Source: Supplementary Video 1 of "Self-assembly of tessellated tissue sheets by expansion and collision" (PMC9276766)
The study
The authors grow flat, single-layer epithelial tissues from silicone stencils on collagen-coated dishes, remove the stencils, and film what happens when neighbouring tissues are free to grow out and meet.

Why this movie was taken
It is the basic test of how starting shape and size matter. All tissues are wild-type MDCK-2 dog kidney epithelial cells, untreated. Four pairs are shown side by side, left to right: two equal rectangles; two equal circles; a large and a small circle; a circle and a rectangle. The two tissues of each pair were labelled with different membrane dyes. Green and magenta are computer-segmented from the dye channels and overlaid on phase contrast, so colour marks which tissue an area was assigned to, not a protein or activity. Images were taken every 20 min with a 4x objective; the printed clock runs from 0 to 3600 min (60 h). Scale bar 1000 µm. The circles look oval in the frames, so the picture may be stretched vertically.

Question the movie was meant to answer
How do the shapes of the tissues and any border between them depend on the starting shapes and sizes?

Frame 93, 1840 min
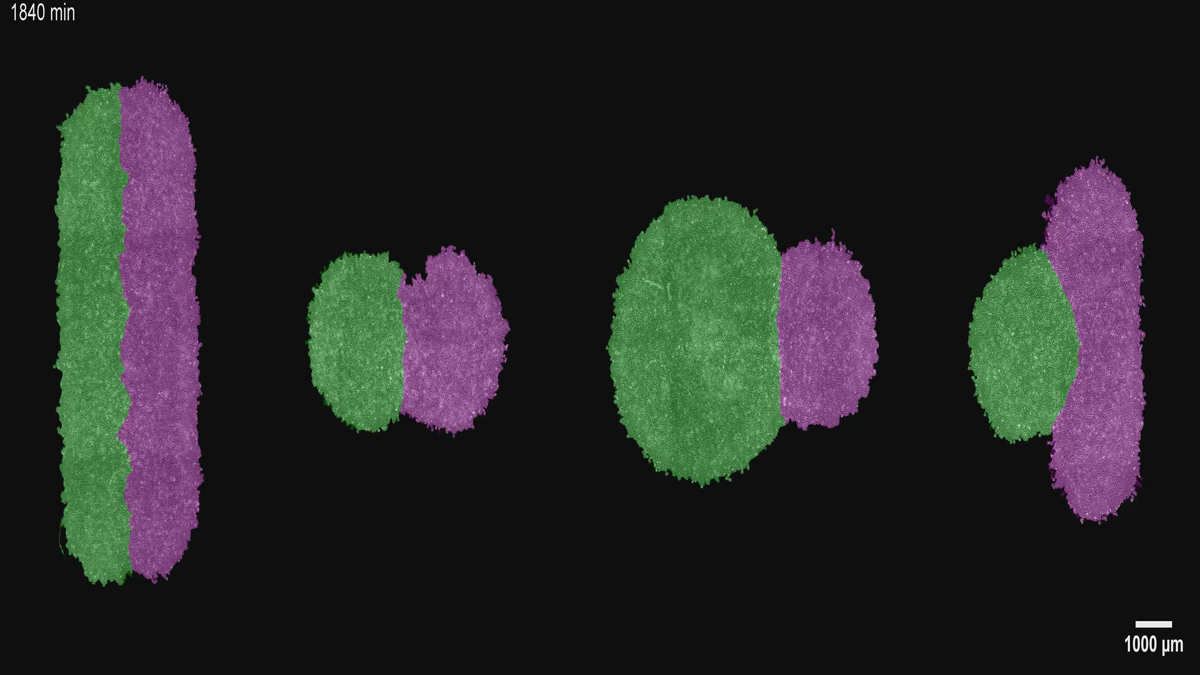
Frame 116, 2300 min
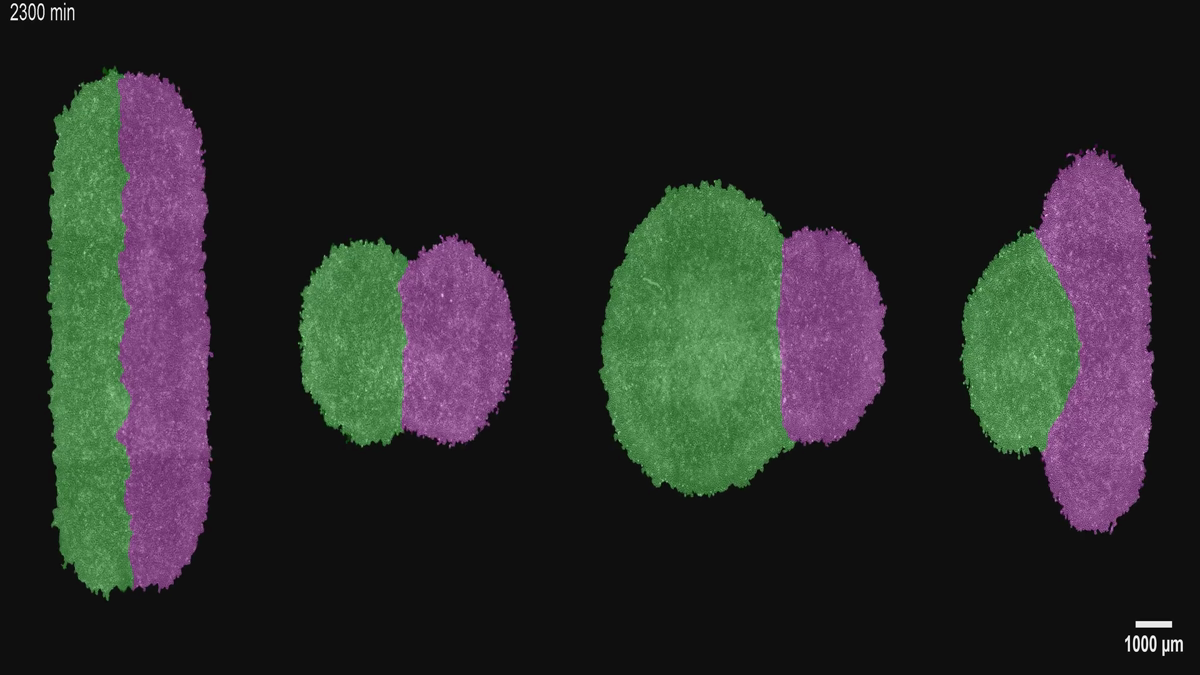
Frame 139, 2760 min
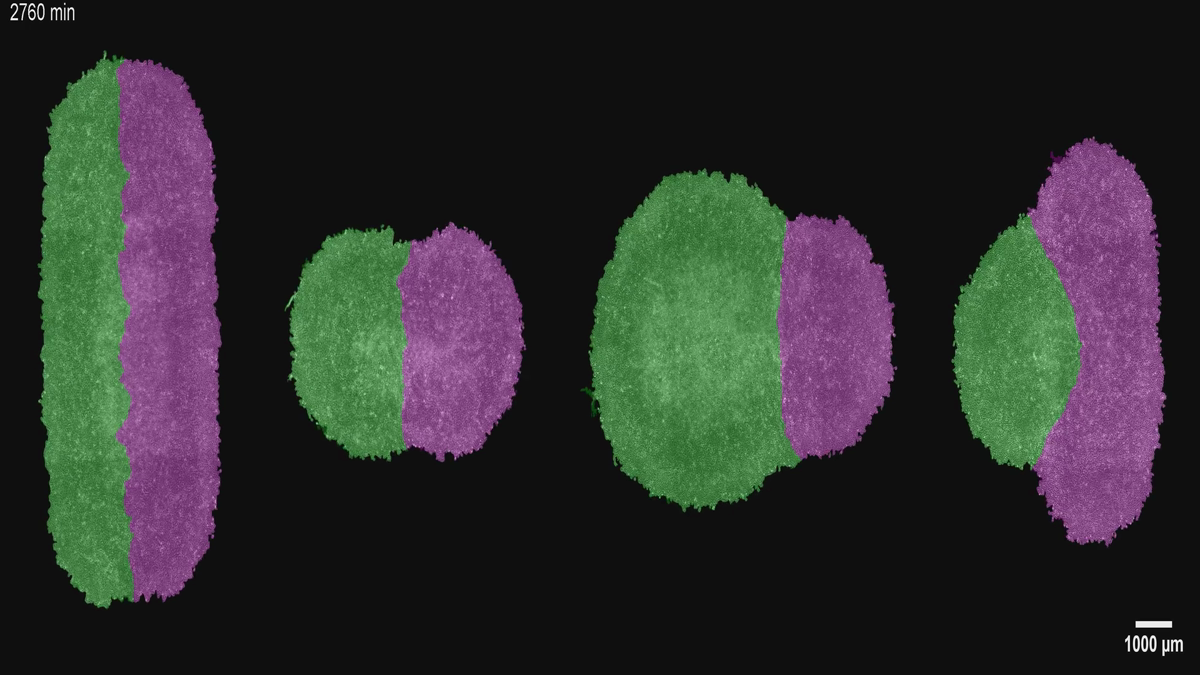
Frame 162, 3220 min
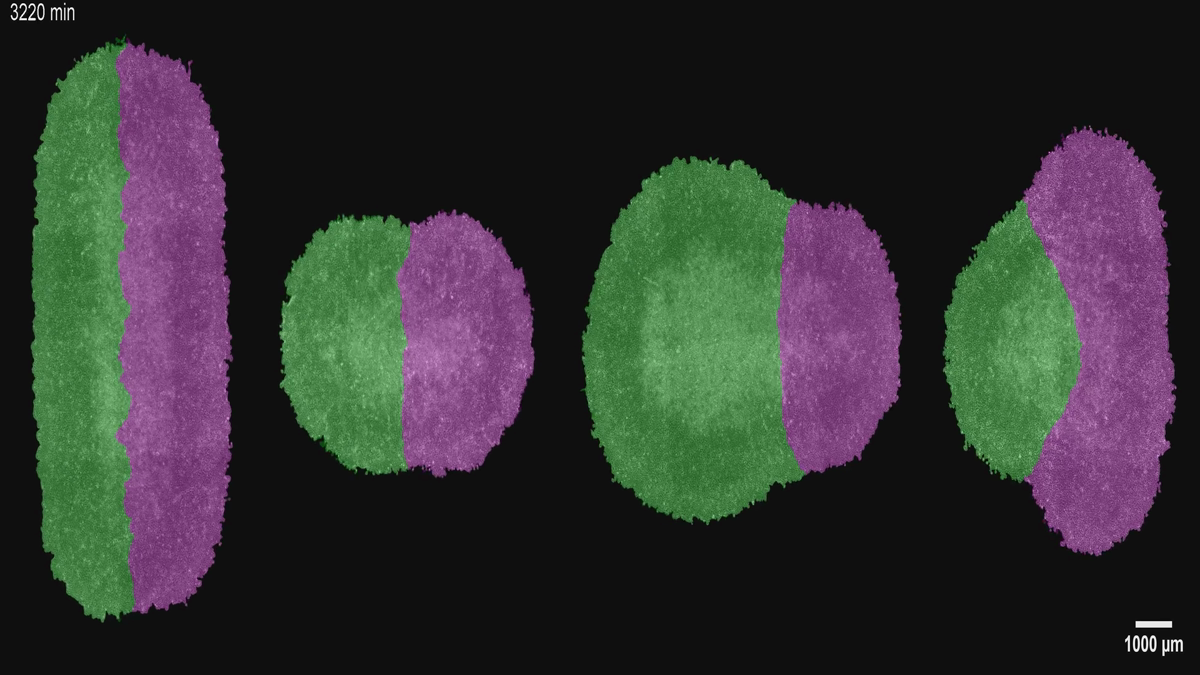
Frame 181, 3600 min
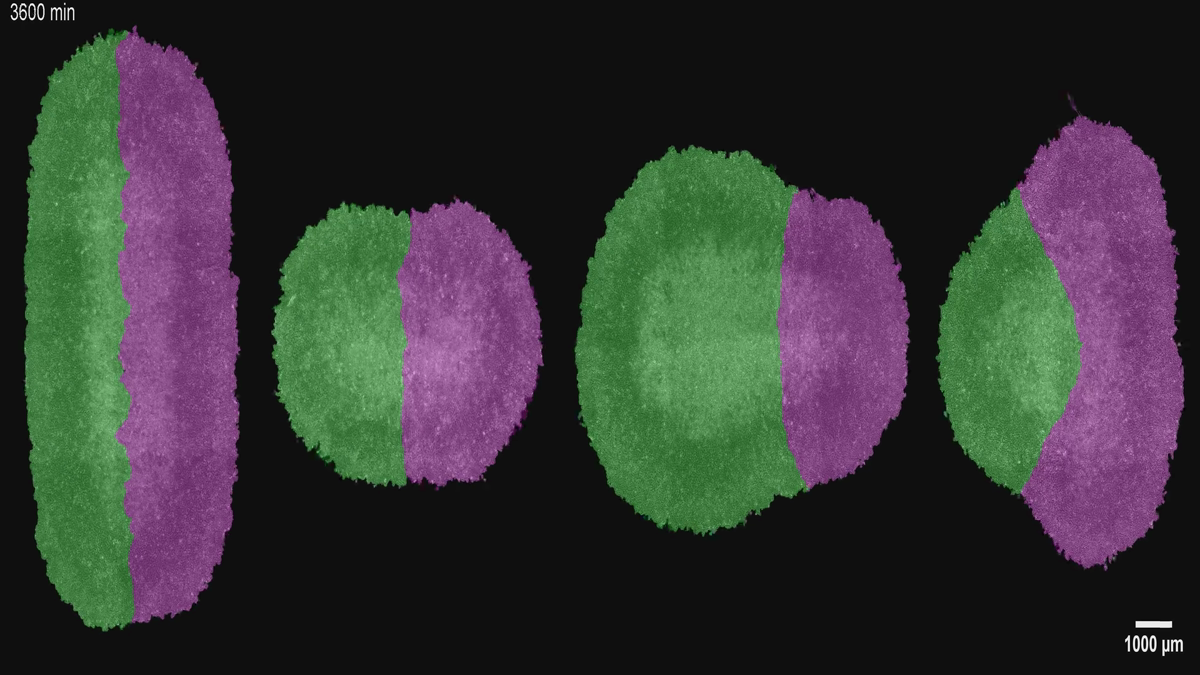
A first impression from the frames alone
The bright core edge stays nearly still in the dish and lies near the original stencil footprint while the rim widens. By eye, the large circle's bright core spans about 3.4 mm from 2760 to 3600 min, close to that tissue's starting width. Over the same time the free rim widens from about 1.4 to 1.7 mm. The late bright zones of the equal circles, rectangles and circle-rectangle pair also lie roughly over their original footprints and the closed gaps. A core set by fixed distance from the free edge should move outward with that edge. A still boundary suggests that cells seeded early stay in place and crowd, or that the old footprint differs in matrix or adhesion. The positions are rough readings from contact sheets. Image tiling is also fixed in the dish, and the core has some straight sides, so tile shading could contribute to the apparent stillness. It cannot easily explain why the brightening appears only after about 1740 min.

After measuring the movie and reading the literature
Slow bright tissue cores cross their starting outlines
A bright, nearly motionless centre forms late in these growing cell sheets and spreads more slowly than the outer edge; in one large circle it ends close to the starting outline, but in a close-up movie tissue that began near that outline had moved about 0.6-1.1 mm outward, so the core is not made of cells that stayed put.

The first reader saw a pale core in each late tissue and proposed that its edge stays still over the stencil outline, perhaps because early cells stay put or the old footprint differs. No nuclei were counted and no matrix was stained, so cause is not tested here.

The core is real. Tile shading exists, but against each pixel's own past the large circle's centre still brightens by about 19%, while tissue just outside its west outline stays flat. Its edge is slow. In the large circle it moves outward at 4-14 µm/h in 7 of 7 directions, against 30-35 µm/h for the free edge, ending 0.1-0.3 mm outside the outline. A second measure gives 11-40 µm/h. Over all tissues, 11 of 22 directions are within 10 µm/h of still, 9 move out faster and 2 move in. So "slow" is supported and "nearly still" holds for about half the directions.

The outline match is weaker. At frame 175 the edge lies outside the outline in 22 of 22 directions, though some offsets are within error. The share of core inside old outlines falls clearly in 2 of 4 pairs and hardly changes in the rectangles and circle-rectangle. Distance from the free edge fits better in 4 of 4 pairs at the end and in 35 of 40 comparisons, with one parameter more. The initially bare gap between equal circles brightens with the seeded areas, less strongly at the end.

The stay-in-place mechanism fails its most direct test. In Video 3, in 2 of 2 tissues, tissue starting near the edge is carried about 0.6-1.1 mm outward by 60 h. A zone of near-stillness, fine texture and higher brightness forms inside and spreads well past the outline. This is flow, not tracked cells, and the innermost tissue does move least. Most of the late outer core is therefore not made of cells that were seeded there.

The best explanation is ordinary crowding spreading from the centre. The paper plots it for rectangles as widening density contours and a slow centre (Fig. 2e-f), and Fig. 1 shows the pale cores; Supplementary Figs. 1-7 do not address them. The nearest earlier paper, from the same group, describes dense, slow, cell-cycle-arrested cores in 3.4 mm circles from about 30 h. What is left is a small descriptive detail: whether one large circle's core partly stalls near its starting size. One tissue cannot separate that from chance.

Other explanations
1. Early-seeded cells stay in place and crowd (about 4%). For: the late core is still; the main-movie flow at the large circle's outline is about 0 from frame 120; the innermost tissue moves least. Against: near-outline tissue moves about 0.6-1.1 mm in 2 of 2 tissues of Video 3; the main movie also shows outward flow of about 8-17 µm/h at that outline at frames 40-100 (coarse, biased to zero).

2. The old footprint differs in matrix or adhesion (about 3%). For: the near match in the large circle. Against: the gap between equal circles, bare at the start, brightens with them (9% v 9% at frame 140), though less at frame 180 (18-19% v 27-28%), and that difference does not exclude a weak effect. Untested: no matrix stain.

3. Tile shading only (about 3%). For: real steps; straight sides; the Video 2 left edge. Against: time-dependent after per-pixel correction; the large circle's west edge (x~640) is away from the vertical step at x~662-670.

4. Core set by a strictly fixed distance from the free edge (about 5%). For: better overlap than the outline in 35 of 40 comparisons; area-equivalent distance steady in rectangles (1.84 to 1.81 mm) and large/small (1.71 to 1.73). Against: it falls in equal circles (1.64 to 1.39) and circle-rectangle (1.90 to 1.68); in the large circle 7 of 7 directions move at less than half the free-edge speed.

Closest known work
PMC7498264 (eLife 2020, same group; opened) is nearest: freely expanding 1.7 and 3.4 mm MDCK circles. Large-tissue cores become dense, slow and cell-cycle arrested from about 30 h while the edge zone is independent of starting size; density is explained by outward flow plus proliferation. Same: cells, sizes, slow dense core, fast rim, timing. Different: single tissues to 46 h, density and cell cycle measured directly; no comparison of core edge with starting outline in the passages read (its figures could not be viewed). Left as new: only the position and speed of the phase-bright edge relative to the outline in fused tissues, a small descriptive addition.

PMC9276766 (source; opened): dense, slow core in fused rectangles.

PMC13494834 (Life Sci Alliance 2026; opened by keyword): 1.5 mm colonies converge in size and density; no footprint-pinned core in the passages returned.

PMC4831833 (search result only, not opened): edge speed depends on initial confining shape; edges, not cores.

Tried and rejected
Raw brightness maps: rejected for tile shading. Uncorrected ray profiles returned no values. A false bright seam in rise maps was masked. Threshold speed and ratio half-level disagree; both reported. First Video 3 flow run crashed and was replaced. A check failed after its useful output. The 21-px Video 2 scale reading was wrong; positions there are in pixels. Main-movie flow is too coarse to stand alone. After review: dropped the general claim that cores 'keep growing', and corrected the equal-circle offset from 0.1-0.3 to 0.18-0.34 mm.

